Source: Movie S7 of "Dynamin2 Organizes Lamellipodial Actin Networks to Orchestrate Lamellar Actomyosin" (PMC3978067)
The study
The authors use siRNA to deplete the large GTPase dynamin2 in U2-OS human osteosarcoma cells and film fluorescently tagged cytoskeletal and adhesion proteins in living cells, to test what dynamin2 does in the actin networks near the cell edge.

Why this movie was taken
It compares focal adhesions and actin at the edge of a cell given non-targeting control siRNA (left, si-control) and a cell given dynamin2 siRNA (right, si-dyn2). Both transiently express GFP-paxillin, which marks focal adhesions, and mCherry-α-actinin, a marker for actin filaments that can also be found at adhesions. Top row: merge, paxillin green and α-actinin red (overlap yellow); middle row: GFP-paxillin alone; bottom row: mCh-α-actinin alone. Cells were plated for 2-3 h on fibronectin. Spinning-disc confocal, single focal plane at the cell-substrate interface, one frame every 10 s for about 20 min (121 frames). No clock or scale bar is visible in the frames supplied.

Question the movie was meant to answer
Do adhesion formation, adhesion shape, and the behaviour of α-actinin relative to adhesions differ between control and dynamin2-depleted cells, and if so how?

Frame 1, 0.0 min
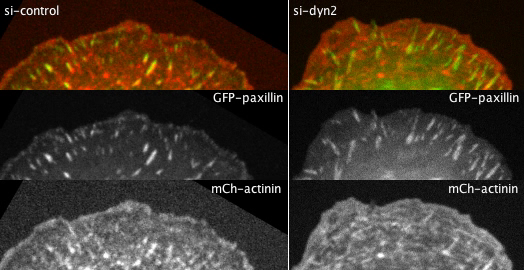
These U2-OS cells are spreading on fibronectin, gripping it through integrins linked to actin by paxillin-containing adhesions. In a typical lamellipodium, Arp2/3-driven actin polymerization pushes the membrane forward while the network flows rearward. Small nascent adhesions form beneath it, and those that engage the flowing actin elongate and mature under myosin II tension. α-Actinin crosslinks actin filaments and helps couple them to adhesions. Dynamin2, best known for membrane scission in endocytosis, also associates with actin, so its loss could alter this coupling, or adhesion turnover through integrin trafficking.

The control cell already shows a graded adhesion population: faint paxillin puncta line its edge, probably nascent adhesions, while brighter, short, elongated plaques sit farther in. Its α-actinin forms a rim at the edge and, deeper, bright patches, several of which overlap paxillin plaques. In the dynamin2-depleted cell, many adhesions are long and slender, pointing roughly toward the edge, and edge puncta are less obvious. Its α-actinin forms a more fibrous meshwork, with strands partly parallel to the margin and less conspicuous concentration at adhesions. The stronger diffuse paxillin signal may only reflect higher expression or a thicker cell region. One frame of one cell per condition cannot reveal assembly, sliding or turnover; the following frames must test those.

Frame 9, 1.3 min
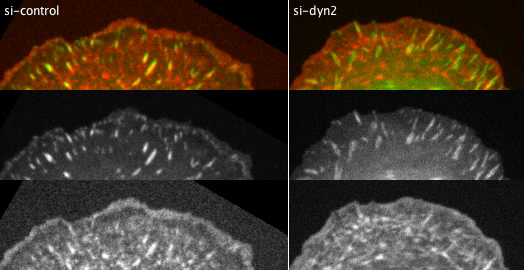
Over this first minute or so, both cells remodel their edges faster than their adhesions. The control cell protrudes modestly along one flank, where the α-actinin rim broadens and a small corner pushes outward, consistent with actin polymerizing against the membrane. Faint paxillin spots lie within and just behind this new rim, and one near the corner brightens, perhaps a nascent adhesion gaining paxillin as the edge advances past it.

The dynamin2-depleted cell instead withdraws on both flanks. One shoulder changes from smoothly convex to scalloped, with the margin dropping back between paxillin-rich adhesions that hold their positions. These adhesions probably pin the membrane while unsupported lamellipodium collapses or is pulled in by myosin II. Behind that shoulder, α-actinin gathers into brighter patches, probably actin compacting as the edge retreats.

The larger plaques in both cells barely move, so the shape difference persists but turnover remains untested. Edge cycling is normal, so the opposite motions could simply reflect different phases.

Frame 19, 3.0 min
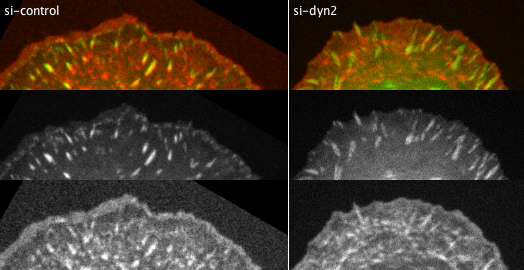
The control cell runs a rapid protrusion-retraction cycle at its edge while its established adhesions stay put. A broad lamellipodium rich in α-actinin swells out beside the apex until about 2.2 min, then collapses within roughly 20 s, leaving a notch and a bright α-actinin clump that fades. Paxillin in that lobe stayed diffuse, without distinct new plaques, so it probably failed to anchor before actin retracted or folded back. The edge falls back to about the row of paxillin puncta behind it, and by 3.0 min the opposite side of the apex is protruding. This supports the earlier caution that the cells' opposite motions reflected phase.

The dynamin2-depleted cell makes smaller excursions, and its margin becomes finely scalloped between elongated adhesions that largely persist. One α-actinin streak sharpens along an edge adhesion, suggesting local bundling, so α-actinin is not simply excluded from adhesions here. Its deeper strands, however, stream inward past the nearly stationary paxillin plaques, about three times as fast as α-actinin moves in the control cell if the two panels share a scale. Actin is probably flowing rearward here with little hold on the adhesions. Adhesion turnover remains unresolved.

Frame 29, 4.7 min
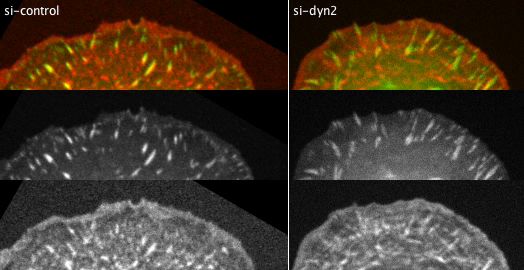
The control cell repeats its protrusion-retraction cycle at a new site. A lamellipodial lobe swells from one shoulder by about 3.5 min, broadens and flattens by 3.8, and is back to a thin α-actinin rim by 4.2. Paxillin within it is again mostly diffuse, so the lobe probably advanced faster than it could build stable adhesions to resist retraction. Meanwhile the notch on the far side of the apex fills in. The elongated plaques behind keep their places and shapes, so these brief edge cycles do not require them to disassemble.

The dynamin2-depleted cell now protrudes on both flanks: its scallops smooth out and an α-actinin-rich margin extends past the slender adhesions, which largely persist. Depletion therefore has not abolished protrusion, and the earlier withdrawal was at least partly a phase of the cycle. The α-actinin streak along one edge adhesion lasts to about 4.3 min, then weakens while its paxillin remains, suggesting local actin bundling can loosen without immediate adhesion loss.

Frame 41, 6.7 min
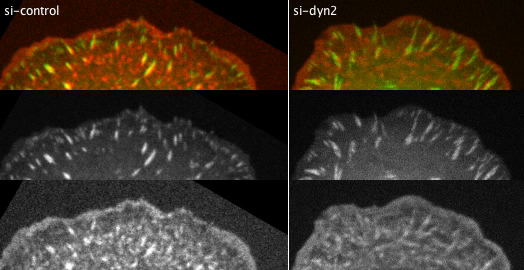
The control cell's lamellipodium continues its rapid cycling, but this time leaves probable new grip points. Beside the apex, an α-actinin-rich lobe advances to a sharp corner by 5.3 min, then retracts raggedly by 6.0-6.3. Short paxillin spots now mark that shoulder's margin, where paxillin had been diffuse, perhaps nascent adhesions or paxillin held in retraction spikes. The older plaques stay in place.

The dynamin2-depleted cell retracts between its edge adhesions by 5.7 min, then sends rounded lobes past them, first at one shoulder and later at the apex. It is also assembling adhesions: a pair of short paxillin spots on that shoulder brightens, and small new ones appear on the lower flank by about 5.7 min. Its long, slender adhesions mostly persist, although one inner one dims, so turnover has not stopped. The α-actinin streak along one edge adhesion is strong again at 5.3-5.7 min, so its earlier weakening was a fluctuation, not lasting loss. Other α-actinin strands lie across the inner ends of adjacent adhesions but keep drifting inward while the paxillin stays, so they are probably sliding past rather than anchored there. Fading of signal in the last frame may be focus drift, so it cannot be read as disassembly.

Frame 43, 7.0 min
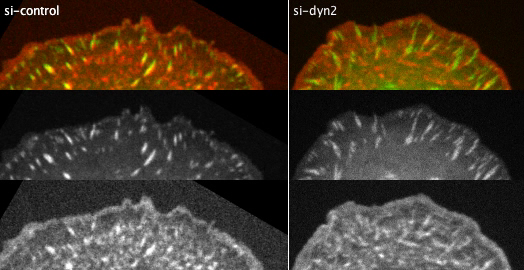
Over these 20 seconds, both cells reshape their lamellipodia while their established adhesions hold. In the control cell, the apex breaks into two small peaks with bright α-actinin, and the edge beside it sinks into a deeper notch. Local retraction has probably compacted or folded actin there, leaving the peaks as remnants. Both lower flanks advance with a thin α-actinin rim, so neighbouring edge sectors protrude and retract independently.

In the dynamin2-depleted cell, one shoulder indents between adjacent adhesions, and the rounded apical lobe sharpens to a point near the outer end of a long, slender adhesion. That adhesion may be supporting the membrane while the edge beside it withdraws. The paxillin plaques keep their length and position, too little time having passed to judge turnover.

Its deeper α-actinin strands are crisp again, mostly running across the adhesions' direction and lacking matching paxillin. Their quick return supports focus drift, rather than disassembly, as the cause of the earlier fading.

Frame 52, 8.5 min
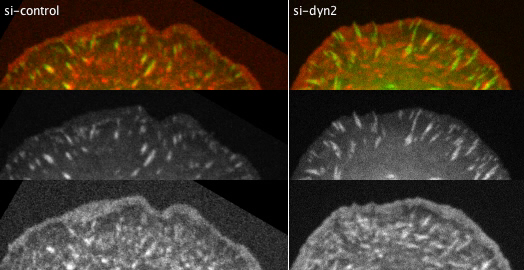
The control cell launches a broad new lamellipodium. The apical peaks first shrink to a single spike while the notch beside it persists. Then, from 8.0 to 8.5 min, an α-actinin-rich band swells along the flank next to the apex, and a second lobe advances across the notch. The band's rear lies near the row of edge adhesions, which keep their places as the new network grows beyond them. Paxillin in the band is still diffuse, so actin is again outrunning visible adhesion assembly. The control plaques all dim together at 8.5 min, which suggests a focus change rather than disassembly.

The dynamin2-depleted cell fills its shoulder indentation by about 8.0 min, and a smooth α-actinin margin widens along the opposite flank. The first shoulder then pulls back, leaving small points at the outer ends of slender adhesions, which probably resist the retracting membrane. Their outer ends stay put, but the young pair of adhesions on this shoulder has roughly doubled in paxillin contrast since 7.0 min or just before, and begins to extend inward. Adhesions therefore still mature after depletion, by elongating along the direction in which actin moves. Behind them, α-actinin brightens in patches, probably actin carried back and compacted as the edge retreats.

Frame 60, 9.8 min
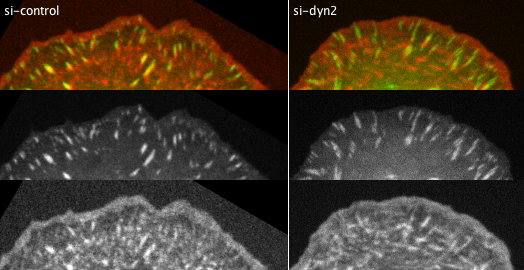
The control cell completes another protrusion-retraction cycle and starts the next, this time with signs that its edge is building new grips. The lobe across the notch peaks near 8.7 min, then falls back by 9.0 min to a ragged margin with brighter α-actinin, probably compacted actin; the band on the other flank thins more gradually. A paxillin spot at the apex, faint there for several minutes, keeps brightening, and another beside the notch stays put as the collapsed lobe swells past it again by 9.7-9.8 min. Their persistence favours nascent adhesions over paxillin merely swept up by retraction. The plaques brighten again by 8.7 min, supporting a focus change as the cause of their dimming.

The dynamin2-depleted cell fills its scalloped shoulder from about 9.3 min, while its opposite lower flank bulges outward. Most slender adhesions persist and the shoulder pair keeps elongating, but one inner adhesion has almost vanished. A short α-actinin streak brightens over the inner part of one adhesion near the apex, consistent with local bundling, while most deeper strands still lack matching paxillin and keep drifting inward.

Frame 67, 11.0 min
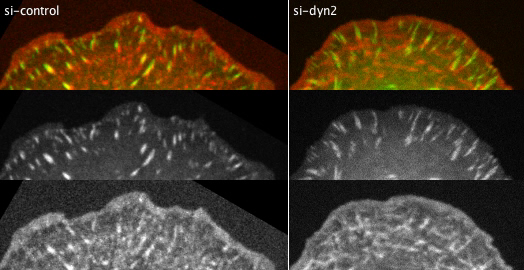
The control cell appears to turn one of its new edge contacts into a working grip. A compact paxillin spot near the apex stays fixed and brightens while the α-actinin-rich lamellipodium advances, narrows to a peak around it by 10.7 min, then broadens again. From 10.7 to 11.0 min, α-actinin brightens over that spot, suggesting that crosslinked actin is coupling to a nascent adhesion, although compaction in the narrowed lobe could contribute. The neighbouring lobe collapses to a ragged shoulder by 10.3 min, while one lower flank advances and a fresh lobe swells on the opposite shoulder by 11.0. On that opposite side a new paxillin plaque strengthens quickly, whereas two older inner contacts on the flank fade, so adhesions turn over here as well as persist.

The dynamin2-depleted cell holds its lower-flank bulge until about 10.3 min, then withdraws it to the outer ends of slender adhesions by 10.7, while its apical margin re-expands into smooth lobes. Those adhesions persist. α-Actinin strengthens along the adhesion near the apex, but the deeper strands continue inward past stationary paxillin, so local bundling at one adhesion does not stop the flow around it.

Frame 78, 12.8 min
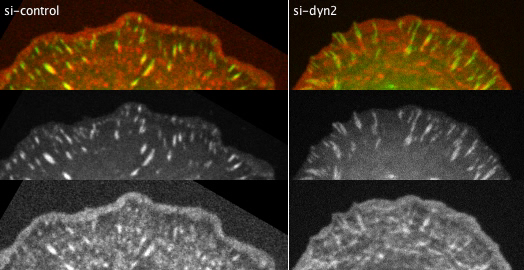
The control cell turns its separate lobes into one continuous lamellipodium, with adhesions accumulating at its base. The shoulder lobe sharpens to a peak at 11.3 min and folds back by about 12.2. By 12.8 an even α-actinin band runs over the apex and shoulder, and a row of small paxillin spots persists along its inner part; the brightest was there before this interval, and others become clear by about 12.0. These are probably nascent adhesions, and a fainter spot also persists beside the fixed apical one. The α-actinin over that apical spot fades from about 11.7 while its paxillin stays, so the brightening at 11.0 was probably transient compaction rather than the lasting coupling I suggested. Well behind the edge, the two older flank contacts go on fading.

The dynamin2-depleted cell retracts one shoulder from about 11.7 min, leaving points at the outer ends of slender adhesions, while its opposite flank keeps a smooth α-actinin margin. The shoulder's adhesions are now long streaks, having grown inward from short spots. α-Actinin streaks strengthen along some of them, consistent with bundling under load, yet a long arc-like strand deeper in lacks matching paxillin and moves inward. Other work in U2-OS cells found that adhesion elongation needs rearward actin flow but little tension (PMC3726642), so long adhesions need not mean strong pulling.

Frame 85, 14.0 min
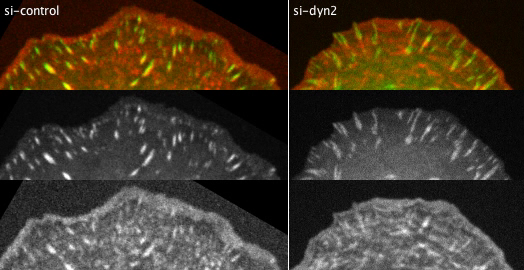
The control cell extends its lamellipodium beyond the new row of adhesions, and some of these now appear to engage crosslinked actin. From 13.2 min the α-actinin band widens outward along the apex and adjoining shoulder, with only diffuse paxillin in its newest part. The small paxillin spots stay put, so they end up well behind the edge instead of riding with it, as nascent adhesions should. By 13.7 min short α-actinin streaks coincide with the fixed apical spot and with one in the row, and both remain at 14.0. Because the lamellipodium is broad here, compaction is a weaker explanation than at 11.0 min, so coupling again looks plausible. On the advancing lower flank, a new paxillin adhesion appears in territory the cell did not cover at the start, so protrusion there is being consolidated.

The dynamin2-depleted cell bulges slightly at its lower flank until about 13.3 min, then withdraws it, while its apex flattens into a broad lobe with a distinct corner. The other shoulder stays stepped between slender adhesions, whose lengths change little in this interval. α-Actinin remains concentrated on one adhesion near the apex, while most deeper arc-like strands still lack matching paxillin and continue inward.

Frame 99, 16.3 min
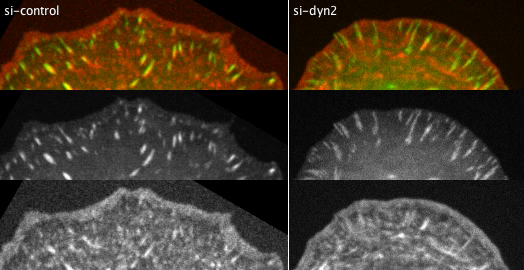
The control cell consolidates new ground with adhesions, and those at the shoulder now seem to set how far its edge can fall back. From 14.3 min its broad lamellipodium turns ragged along the shoulder, and by 14.8-15.2 only a thin α-actinin rim remains, close to the row of small paxillin spots. Those spots survive, and one lengthens slightly while α-actinin still coincides with it to about 16.0 min. This strengthens the case for actin coupling, although short elongation alone does not prove tension. On the lower flank, the new adhesion doubles in paxillin contrast and gains α-actinin. The apex swells and becomes ragged by 15.5 min; the shoulder then re-protrudes to a sharp corner by 16.3, leaving a steep concavity beside it as the neighbouring edge lags.

The dynamin2-depleted cell goes from a scalloped margin, clearest near 15.5 min, to a smooth, nearly continuous α-actinin rim by 16.3, probably as protrusion fills the gaps between its slender adhesions. Those near the edge hold or lengthen slightly, while some inner plaques dim. One near the apex retains strong α-actinin. A long strand deeper in sharpens across the adhesions' direction as it drifts inward, probably actin bundling within the flow rather than at paxillin.

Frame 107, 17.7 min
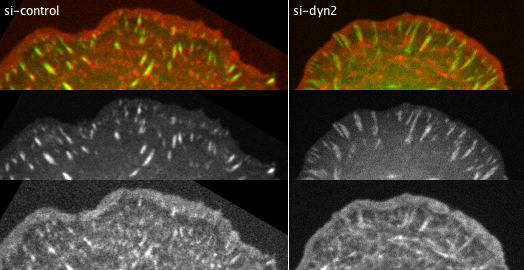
The dynamin2-depleted cell now makes one of its clearest protrusions, and its existing adhesions neither follow the edge nor dissolve. From 16.3 to about 17.0 min its thin apical rim swells into a broad, α-actinin-rich lobe that passes the outer ends of the slender adhesions, while paxillin in the new zone stays diffuse. The lobe then narrows to a peak; one neighbouring sector lags as a dent, and along the other side α-actinin brightens by 17.7, probably actin compacting as the edge stalls or folds. The streak near the apex persists but looks slimmer, and a fainter one becomes clearer along the neighbouring long adhesion, so crosslinked actin can align with several adhesions here, alongside the deep transverse strands.

The control cell pulls back its sharp corner by about 17.0 min while the adjacent concavity fills, leaving a ragged flank. Its opposite shoulder protrudes as a rounded lobe, with a notch before the apex. The small paxillin row survives this cycle too, and α-actinin brightens on one of its spots from 16.8 min, again consistent with coupling.

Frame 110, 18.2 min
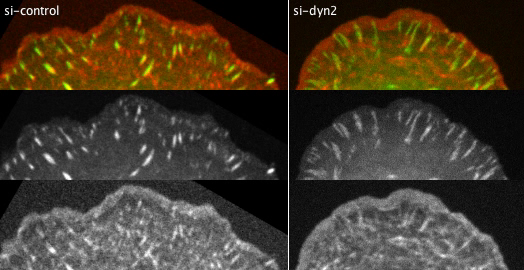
The dynamin2-depleted cell restarts protrusion at its apex, so the α-actinin brightening I read as stalling or folding was at most a brief pause. In half a minute the narrow peak rounds into a broader lobe and the bright α-actinin beside it evens out, as expected if fresh actin growth spreads the network. Notches persist on both sides of the lobe; one lies next to a small paxillin spot at the margin, which may locally hold the membrane back. Under the other, α-actinin forms a curved band at the lamellipodium's base, perhaps actin gathering where the edge lags. The slender adhesions, and the α-actinin streak on one near the apex, keep their places.

The control cell's rounded shoulder lobe falls back to a ragged margin by 18.0 min, leaving its paxillin plaques closer to the edge. Its apex advances slightly, and the opposite flank re-forms small lobes beyond the surviving paxillin row. The cycle again resets actin faster than adhesions in both cells.

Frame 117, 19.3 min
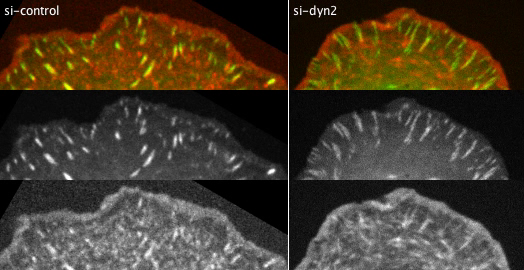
The dynamin2-depleted cell sorts its margin into advancing and retreating sectors without visibly dismantling its edge adhesions. Its apical lobe narrows from about 18.5 min, and for the first time a distinct paxillin spot forms inside this lobe, well ahead of the slender adhesions. It is perhaps a nascent adhesion, or a locally thicker fold, so depletion has not blocked paxillin from clustering in fresh lamellipodium. One neighbouring notch deepens, and the curved α-actinin band behind it becomes a bright, compact streak at the margin by 19.0-19.3, supporting the idea that actin gathers or folds where the edge falls back. The other notch fills into a smooth rim. One lower flank withdraws toward the outer ends of its slender adhesions while the opposite flank advances, so retraction is local rather than cell-wide.

The control cell leaves a thin spike on the shoulder near its paxillin row at 18.3-18.7 min, perhaps a retraction remnant. By 19.0 the α-actinin-rich lamellipodium has absorbed it, and by 19.3 it forms a smooth, broader band. The small paxillin spots survive yet another cycle in place, as expected for substrate-bound contacts. Meanwhile the apex thins and turns ragged, and the concavity beside it steepens.

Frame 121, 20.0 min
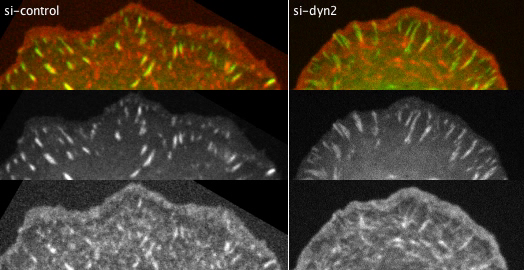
The control cell shifts actin growth sideways. From 19.5 to 19.8 min a wide α-actinin-rich lamellipodium fills the steep concavity on the flank, while the edge between it and the apex falls back, leaving the apex as a peak. The small paxillin row stays fixed as the new network passes it with only diffuse paxillin. By 20.0 α-actinin brightens within this lobe, perhaps actin compacting as it starts to fold. The opposite shoulder also re-protrudes, and α-actinin still marks a short adhesion below the apex.

The dynamin2-depleted cell fills its deep notch only at 20.0, when the compact α-actinin streak there, still bright at 19.7, merges into a smooth rim, so that accumulation was reversible. The paxillin spot in its apical lobe fades by 19.8, so that contact was not stabilized. Its slender adhesions hold.

Across the movie, both cells cycle their edges over lasting adhesions, and both also lose some and make others. The depleted cell differs in its longer, thinner adhesions, some of which grew inward, and in transverse α-actinin strands that stream inward past nearly fixed paxillin. In the control, α-actinin moves far less, especially at plaques. This suggests weaker coupling of actin to adhesions after depletion. One cell per condition cannot establish the cause.

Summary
Both U2-OS cells push lamellipodia forward and retract them within tens of seconds to about a minute, while the adhesions beneath change more slowly. The control cell swelled a lobe by 2.2 min that collapsed within about 20 s, then cycled independently at several sites. Paxillin was usually diffuse in the newest lamellipodium. Small paxillin spots settled near the apex and shoulder from about 5-12 min, stayed fixed as actin passed, and outlasted later retractions. A new adhesion formed on a lower flank from about 13 min, outside the starting outline, while some inner contacts faded. The control cell's visible area grew by nearly 40%.

The dynamin2-depleted cell also protruded, clearly at 16.3-17.0 min, but ended only about 3% larger. It made adhesions too: short spots on one shoulder at about 4-8 min grew inward into long streaks, while several inner plaques faded. Its most consistent behaviour was steady inward movement of α-actinin strands past nearly stationary paxillin.

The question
Adhesion shape and α-actinin behaviour differ clearly between these two cells; formation differs less. Control adhesions are mainly spots and short plaques; depleted-cell adhesions are thinner (median aspect ratio about 2.4 against 1.8) and, just behind the edge, about twice as long. Adhesions form in both, but in the depleted cell they more often elongate into slender streaks; rates were not measured. α-Actinin is enriched more at control plaques and moves inward slowly there. In the depleted cell it moves inward about three times faster overall, nearly as fast over adhesions as between them. The panels are assumed to share a scale, but within each panel paxillin barely moves, so only the depleted cell's α-actinin strongly slides past its adhesions. The contrast is not absolute: an adhesion near the apex keeps α-actinin to 20.0. Two other control and depleted pairs from this study also show faster inward α-actinin movement after depletion. Few cells were compared, and no rescue appears here.

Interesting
1. Depleted-cell actin flows rearward with little apparent hold on adhesions. Dynamin2 may help lock crosslinked actin to them; purified dynamin2 can bundle actin (PMC9127447), and in fibroblasts new adhesions slow the flow locally (PMC2535565). I am fairly sure of the flow, less sure of the cause, since faster myosin pulling would also fit. Speckle imaging of actin with traction force measurement, plus siRNA-resistant wild-type and actin-binding-defective dynamin2, would separate these.

2. The depleted cell's adhesions lengthened inward, along the flow. In U2-OS cells adhesion elongation needs rearward flow but little tension (PMC3726642), so long adhesions may reflect flow, not strong grip. Confidence is moderate. Graded Rho-kinase inhibition, measuring flow and adhesion length together, would test it.

3. The control edge repeatedly fell back to about its row of small paxillin spots and gained ground, while the depleted edge cycled with little advance. Young adhesions may act as a ratchet that depletion weakens, or that cell may already have been nearly spread. Confidence is low; locally releasing single spots and tracking area from plating in many cells would test it.

